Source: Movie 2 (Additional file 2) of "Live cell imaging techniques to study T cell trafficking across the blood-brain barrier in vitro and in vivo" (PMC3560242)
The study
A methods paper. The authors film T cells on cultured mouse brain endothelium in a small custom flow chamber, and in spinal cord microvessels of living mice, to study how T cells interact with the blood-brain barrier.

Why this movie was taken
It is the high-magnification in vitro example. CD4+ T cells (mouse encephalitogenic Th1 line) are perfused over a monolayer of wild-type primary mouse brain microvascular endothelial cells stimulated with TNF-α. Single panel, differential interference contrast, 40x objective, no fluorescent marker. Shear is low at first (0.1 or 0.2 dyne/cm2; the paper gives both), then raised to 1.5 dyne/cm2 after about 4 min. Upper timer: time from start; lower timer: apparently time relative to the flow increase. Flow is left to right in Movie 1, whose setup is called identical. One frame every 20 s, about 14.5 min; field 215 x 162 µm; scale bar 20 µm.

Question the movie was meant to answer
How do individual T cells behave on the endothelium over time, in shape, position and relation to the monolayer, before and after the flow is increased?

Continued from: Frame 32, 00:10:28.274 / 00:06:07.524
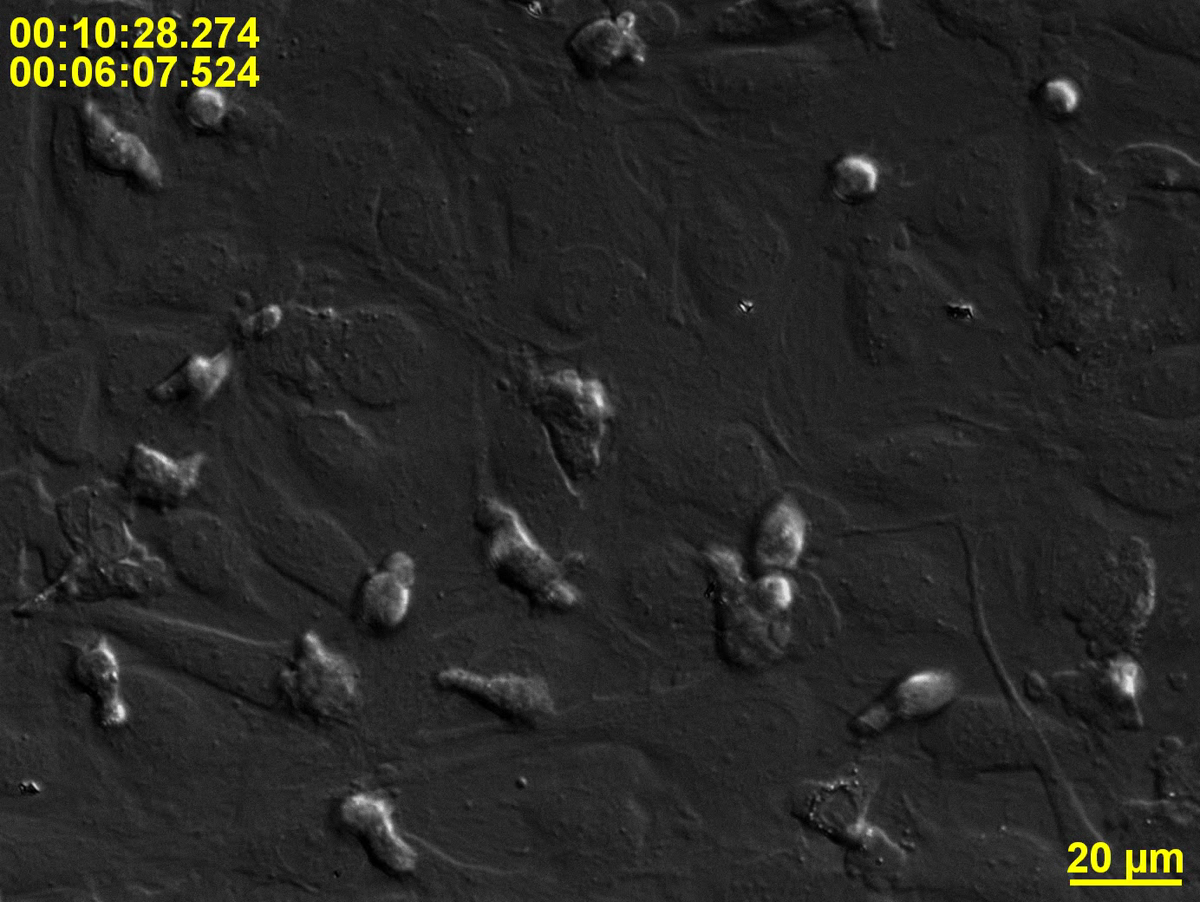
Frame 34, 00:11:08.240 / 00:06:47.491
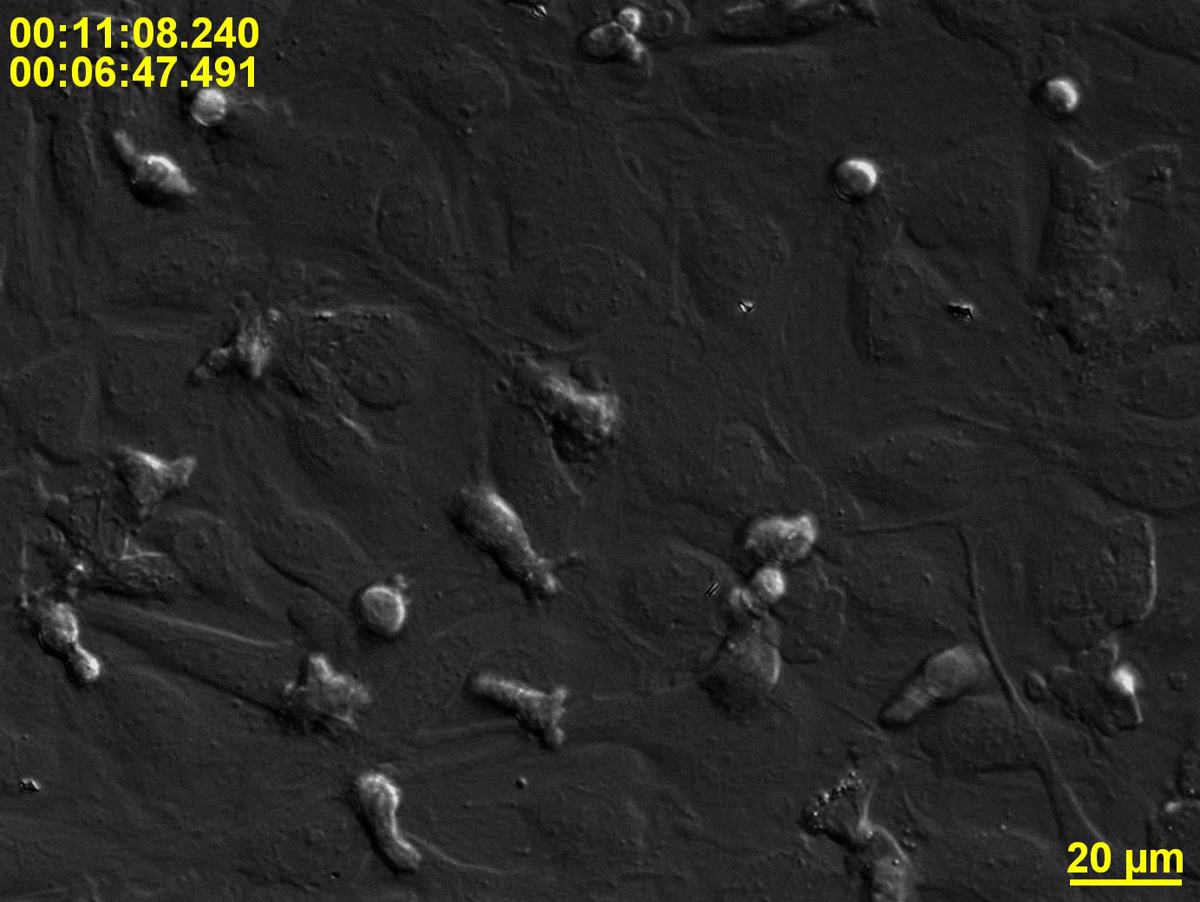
The upper-left granular Th1 cell now completes its flattening: its last raised remnant fades, and a broad sheet with fine folds lies over, or more likely under, the neighbouring endothelial cells. Flat front first and body last again fits crossing, though DIC cannot place its membranes. Right of centre, the thin outline beside the round remnant widens into a rounded patch on endothelium that was smooth at 9:40, so it belongs to a T cell. The formerly two-lobed cell, still round on top, puts out thin lobes on changing sides of its base, probably probing before its body moves.

Others progress less. The lower-right candidate weakens: its small bright spot broadens into an elongated body reaching across the flow, while the outlined part narrows into a granular triangle behind a neck. At the right edge, the upper cell keeps a broad, flat outline and its companion a bright remnant.

Crawling continues: the lower-left cell goes about 9 µm obliquely upstream with its knob trailing, and an upper-left one about 8 µm obliquely downstream, drawing in its rear. The dome right of centre moves about 6 µm across the flow. The tailed cell lowers into a broad front, probably actin-driven spreading.

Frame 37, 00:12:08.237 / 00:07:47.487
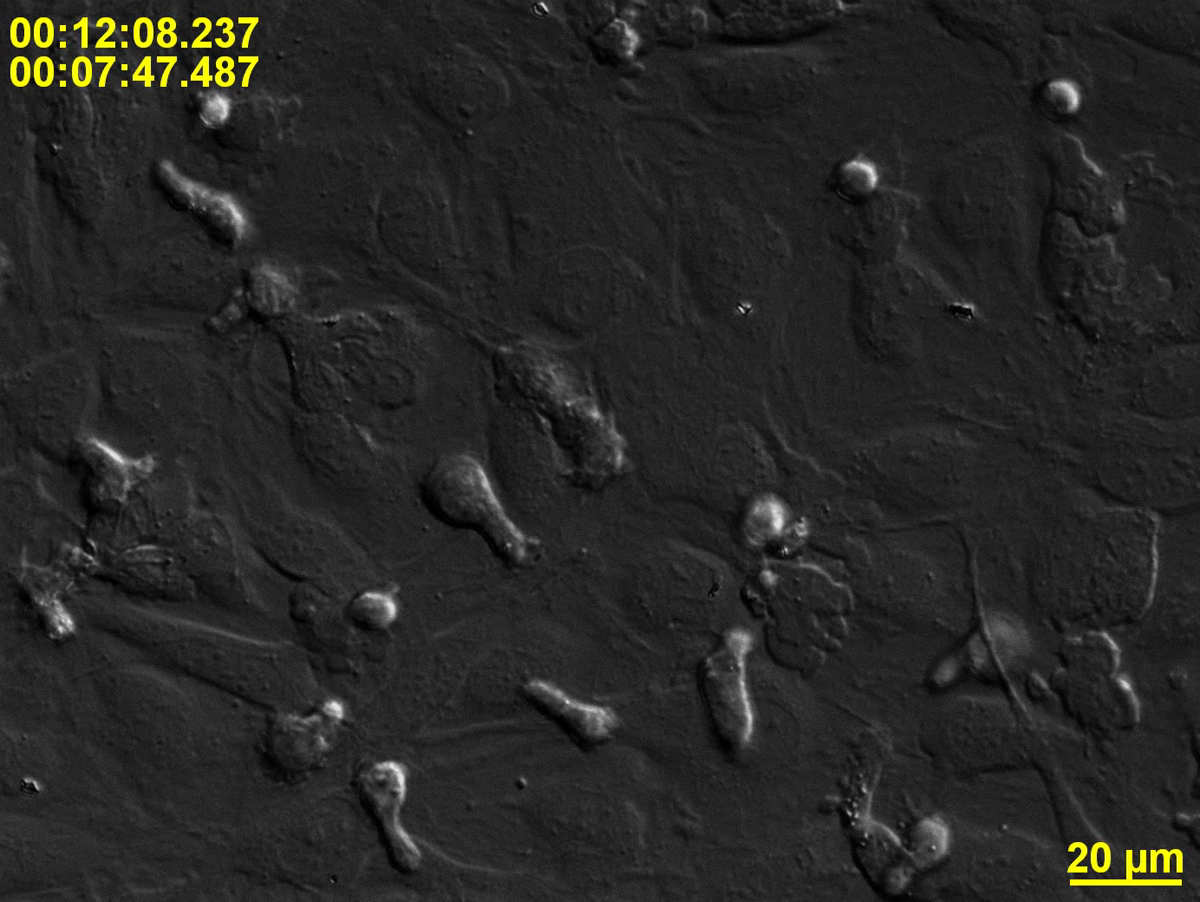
Crossing candidates multiply. Right of centre, the round Th1 remnant shrinks to a small spot within a minute while the thin patch beside it opens into a crisp, scalloped sheet. The lower right-edge cell loses its last bright body to a flat, lobed outline, mostly within the first 20 s, so its sequence was slow rather than stalled. Flat front first and raised body last fits protrusions under the endothelium followed by the body, though DIC cannot exclude spreading on top.

Another unpolarized round cell may be starting: the left-central one shrinks beside a growing outlined patch. Beside the small round cell, a flat outline also appears, but it probably belongs to the upper-right crosser, whose flat body has been moving upstream toward it; the round body itself is unchanged. If so, this is a second flattened cell migrating, again against the flow direction.

Others crawl above: the smooth dome parts from the remnant and elongates; the teardrop just left of centre goes about 7 µm upstream, and the tailed cell below it about 9 µm downstream. Both keep their tails behind, so polarity, not flow, probably sets direction.

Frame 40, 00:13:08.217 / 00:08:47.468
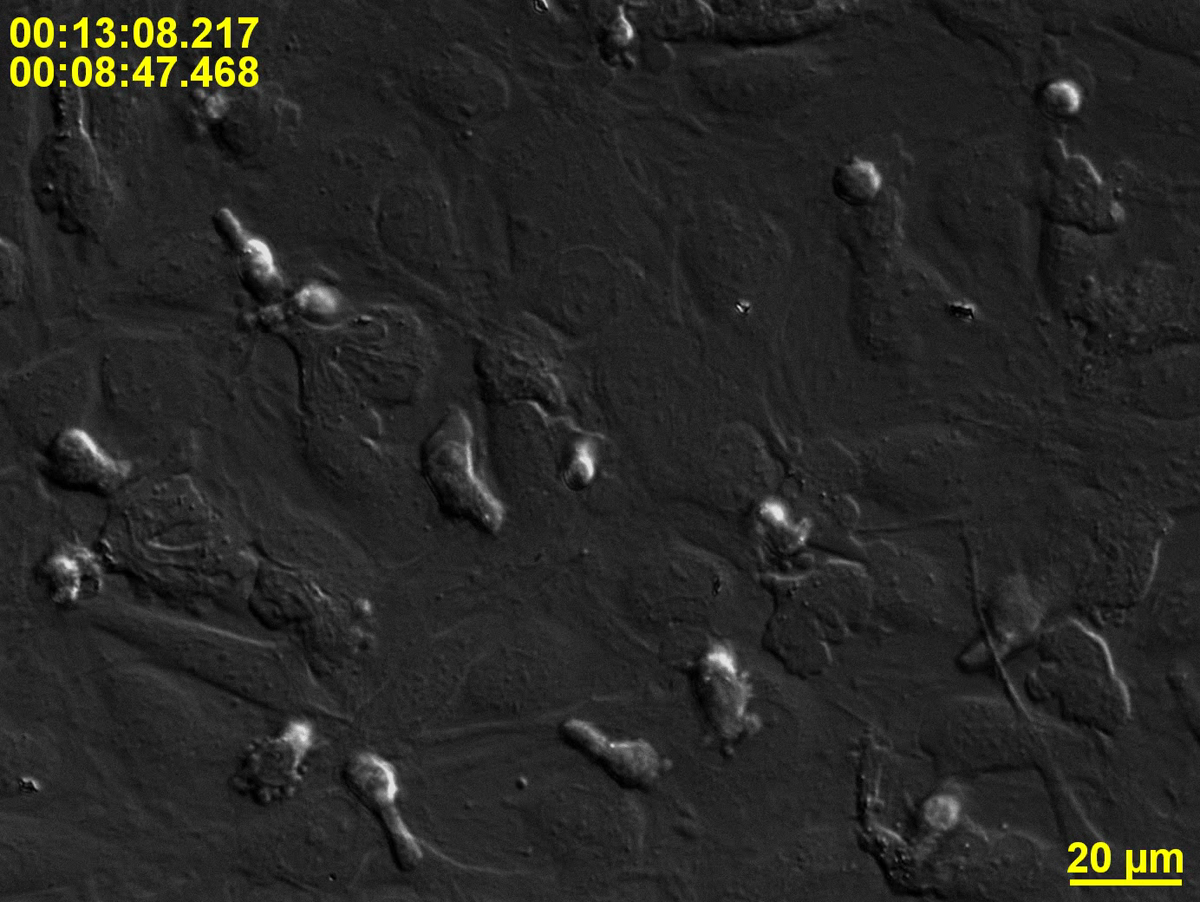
Probable crossing quickens and recruits cells at different stages. The left-central Th1 cell, only a possible start a minute ago, loses half its bright body in 20 s and nearly all of it by 40 s, leaving tiny remnants on a broad, outlined sheet. That strengthens the front-first, body-last reading, probably actin-rich protrusions opening space under the endothelium before the cell body is pulled in. Extreme spreading on top remains possible.

Just downstream of the teardrop, the two overlapping central cells part: a raised oval pinches off and rounds up, while the other stays as a crisp, flat, granular sheet. One has therefore flattened and one is still on top, but their overlap hides which is which. At the top edge, a thin ring-like outline appears beside a shrinking cell, and the upper-left round cell dims beside its own outline. The small round cell stays raised.

Flattened cells remain active: the lower right-edge one smooths its lobes into a broad arc. Above the layer, the upper-left spindle crawls about 12 µm obliquely downstream and reaches a neighbour that has domed up, while the teardrop extends a pointed front across the flow and shortens its tail.

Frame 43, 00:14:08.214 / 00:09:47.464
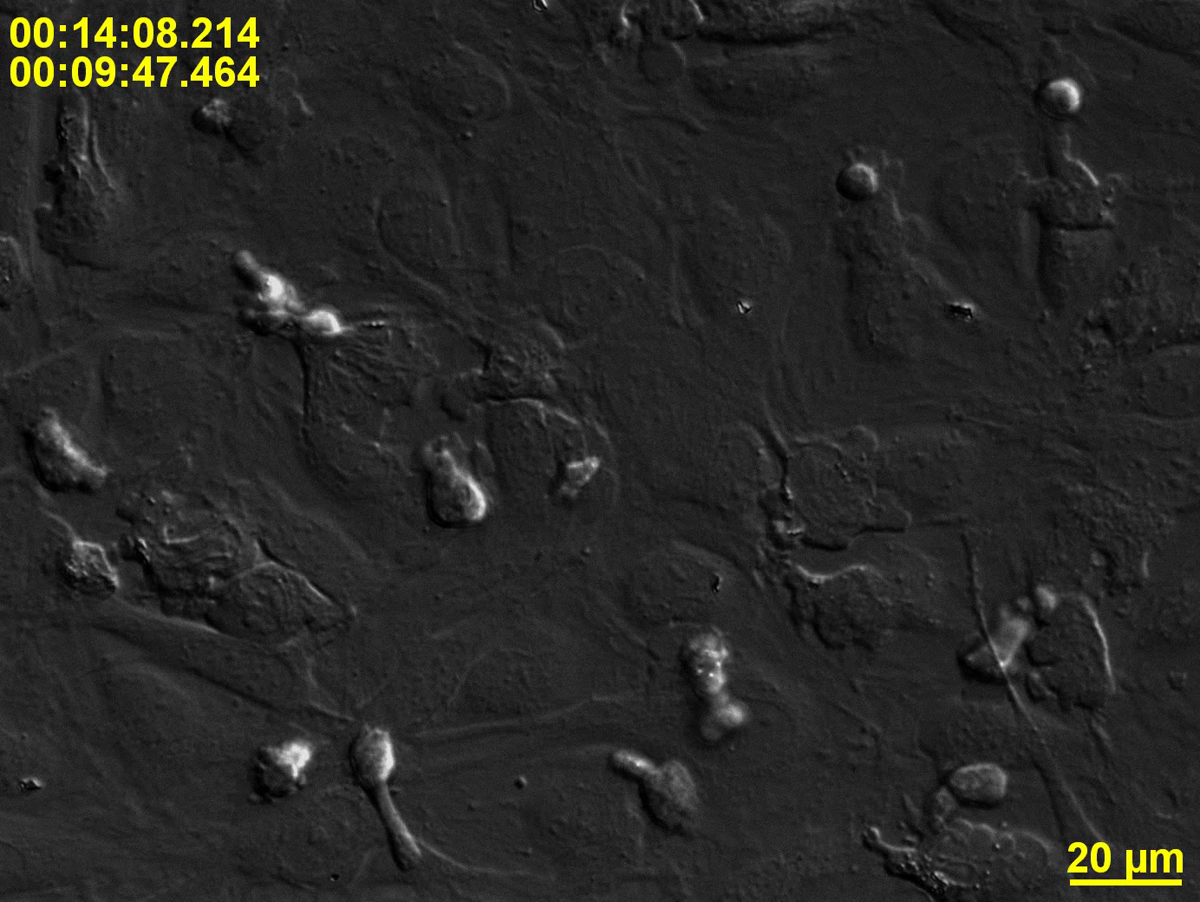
The endothelium is taking in several Th1 cells at once, and more candidates now reach the flat stage. Right of centre, a cell beside the scalloped sheet loses its bright body over 40 s as a second crisp, lobed sheet opens. The left-central cell loses its last tiny remnants and its outline smooths into a lens, as expected if its trailing part has been pulled in. At lower right, a lobed sheet about 25 µm across has opened, joined by a narrow neck to a smooth raised oval. These sheets probably lie under the endothelium, though DIC cannot place their membranes.

The raised central oval rounds up, then drops to a small fragment in the last 20 s, with faint arcs around it: an early candidate. The round cell at the left edge dims into a low granular patch, and the ring-like outline at the top edge enlarges while its cell shrinks to scraps. The small round cell is unchanged, but its neighbour's round body loses about a third of its bright area above its shifting lobes, so it may be entering slowly.

Others still crawl: the lower-central cell moves about 8 µm downstream with its knob trailing, and the left-edge spindle about 4 µm upstream, against drag.

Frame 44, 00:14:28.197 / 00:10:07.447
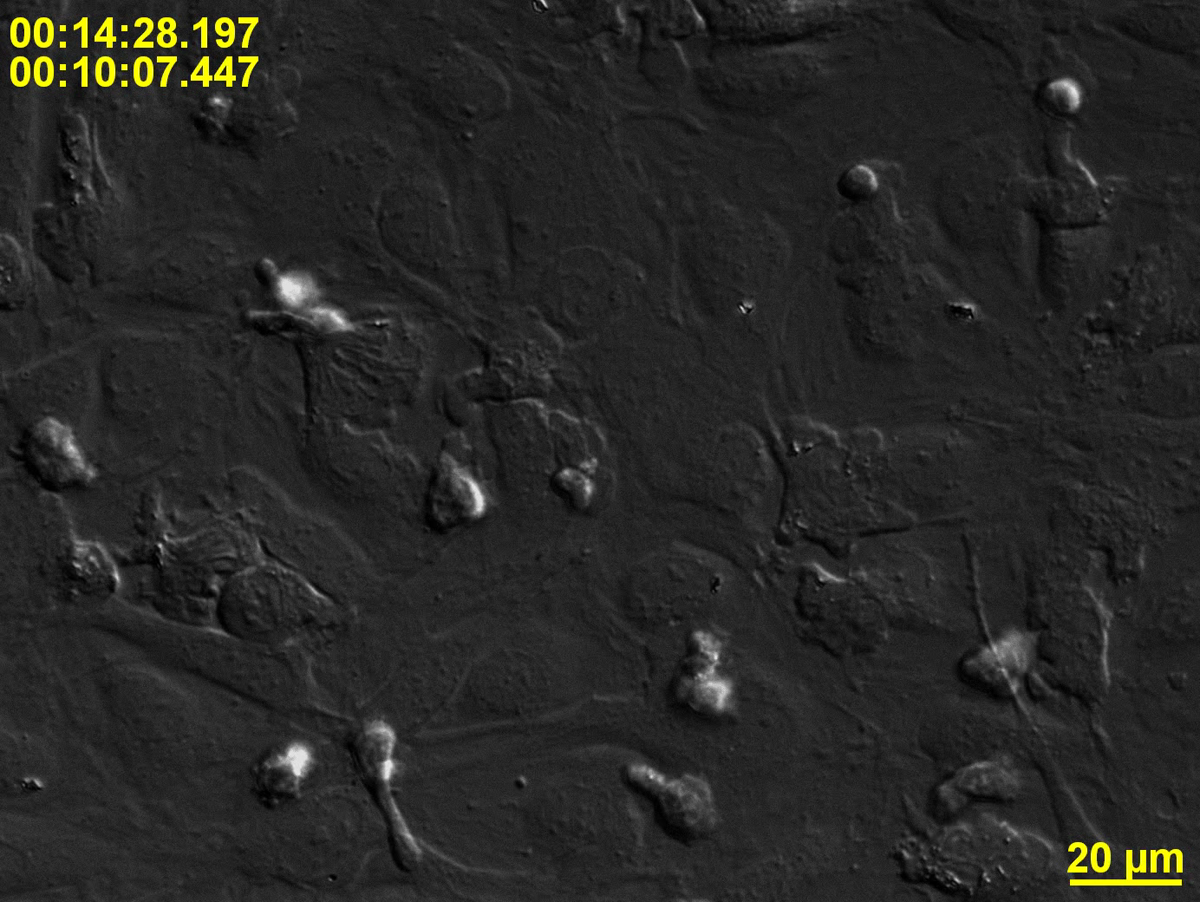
The endothelium is still taking in Th1 cells one by one, ten minutes after the flow-rise mark, with neighbours at different stages. Right of centre, the latest cell to flatten beside the scalloped sheet loses nearly all its small raised remnants along its upstream side, leaving a crisp flat outline, as expected if its last part has been drawn under the layer. At lower right, the smooth oval drops in 20 s to a low, folded shape near the broad sheet; it may be following that sheet inward, or be a second cell spreading on top.

The central oval has not finished: its fragment rounds into a small mound with a knob, so its lowering was not steady. At upper right, the small round cell is unchanged beside a flat outline joined to it by a stalk, probably a neighbour's, whereas the other round cell keeps shrinking above its lobes. One looks inactive, the other slow.

Surface cells keep contracting and crawling. The lower two-lobed cell pulls its lobes together, probably by actomyosin, and the lower-central cell advances about 4 µm downstream, knob trailing. No focused cell is swept away, and the monolayer shows no gaps.

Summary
TNF-α-stimulated brain endothelium captures Th1 cells from slow flow. In other work, LFA-1 and α4β1 then bind ICAM-1 and VCAM-1 to hold them (PMC8121105); no molecules are labelled here. The field went from a few T cells at 0:00 to about 18 by 2:00, while weak contacts failed within 20–40 s. Retained cells spread, contracted and, by 3:40, began to crawl. After the flow-rise mark at 4:20, followed focused cells stayed attached and few new ones landed. They crawled upstream, downstream and across the flow, often with a uropod-like tail, so probably actin and myosin rather than drag drove them.

The first thin, outlined lobe appeared at the right edge by 3:40, still at low shear. From about 5:00, raised bodies shrank beside such outlines. Cells at right, at the right edge and near the upper-left corner were almost flat by 6:40–7:40; others followed, including the upper-left granular cell by 11:08, with a cluster from about 11:28 to 14:28. This probably shows diapedesis: protrusions enter beneath the endothelium, then the body follows. The monolayer showed no visible gaps.

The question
The movie answers partly. Shape and surface behaviour are clear: before the increase, cells arrest, spread and begin crawling (2:00–4:20); afterwards they hold, polarize, turn and crawl in differing directions (4:40–14:28). Position relative to the monolayer is only inferred. Raised cells are on top, while flat, outlined ones are probably beneath (right side, 5:20–7:20; right of centre and left-central, 12:08–14:28). In another coculture filmed by DIC with a second contrast, T cells under the endothelium looked flattened and lacked the dark rim (PMC5810271), which supports this. DIC alone cannot exclude extreme spreading on top. The route, through junctions or through cells, is unresolved. Probing began before the flow rise, so high shear is not needed to start it; without a constant-low-flow control, its later effect cannot be separated from elapsed time.

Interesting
1. Pace differs widely. The left-central cell lost nearly all its raised body within about a minute, whereas the formerly two-lobed round cell needed over four minutes to lose about two thirds of its bright area, and the small round cell never changed. Perhaps the nucleus passes a narrow pore slowly, or some cells never polarize. The difference is clear, the cause a guess. Image labelled nuclei, T-cell membrane and endothelial junctions in three dimensions, and vary T-cell lamin A/C.

2. Probing may be reversible. A thin patch beside the right-of-centre pair lasted from about 5:40 to 10:00 and was then drawn in, and the central cell's leaf-like sheet withdrew by 10:28, although a neighbour overlapping it hides whether its body returned. In other cocultures, 11 of 40 crossing T cells pulled pseudopods back where endothelial focal adhesions stood in the way (PMC5810271). Label T-cell membrane and endothelial adhesions to test this here.

3. Flat cells end close together, as in the two sheets right of centre (14:08). They may enter at shared weak spots, but some move after flattening: the upper-right one probably shifted about 12 µm upstream, and the upstream-edge and left-central sheets came to touch. Leading T cells can also ease the way for followers (PMC5810271). Confidence is low, with few cells. Map entry sites separately from later positions against labelled junctions and ICAM-1.

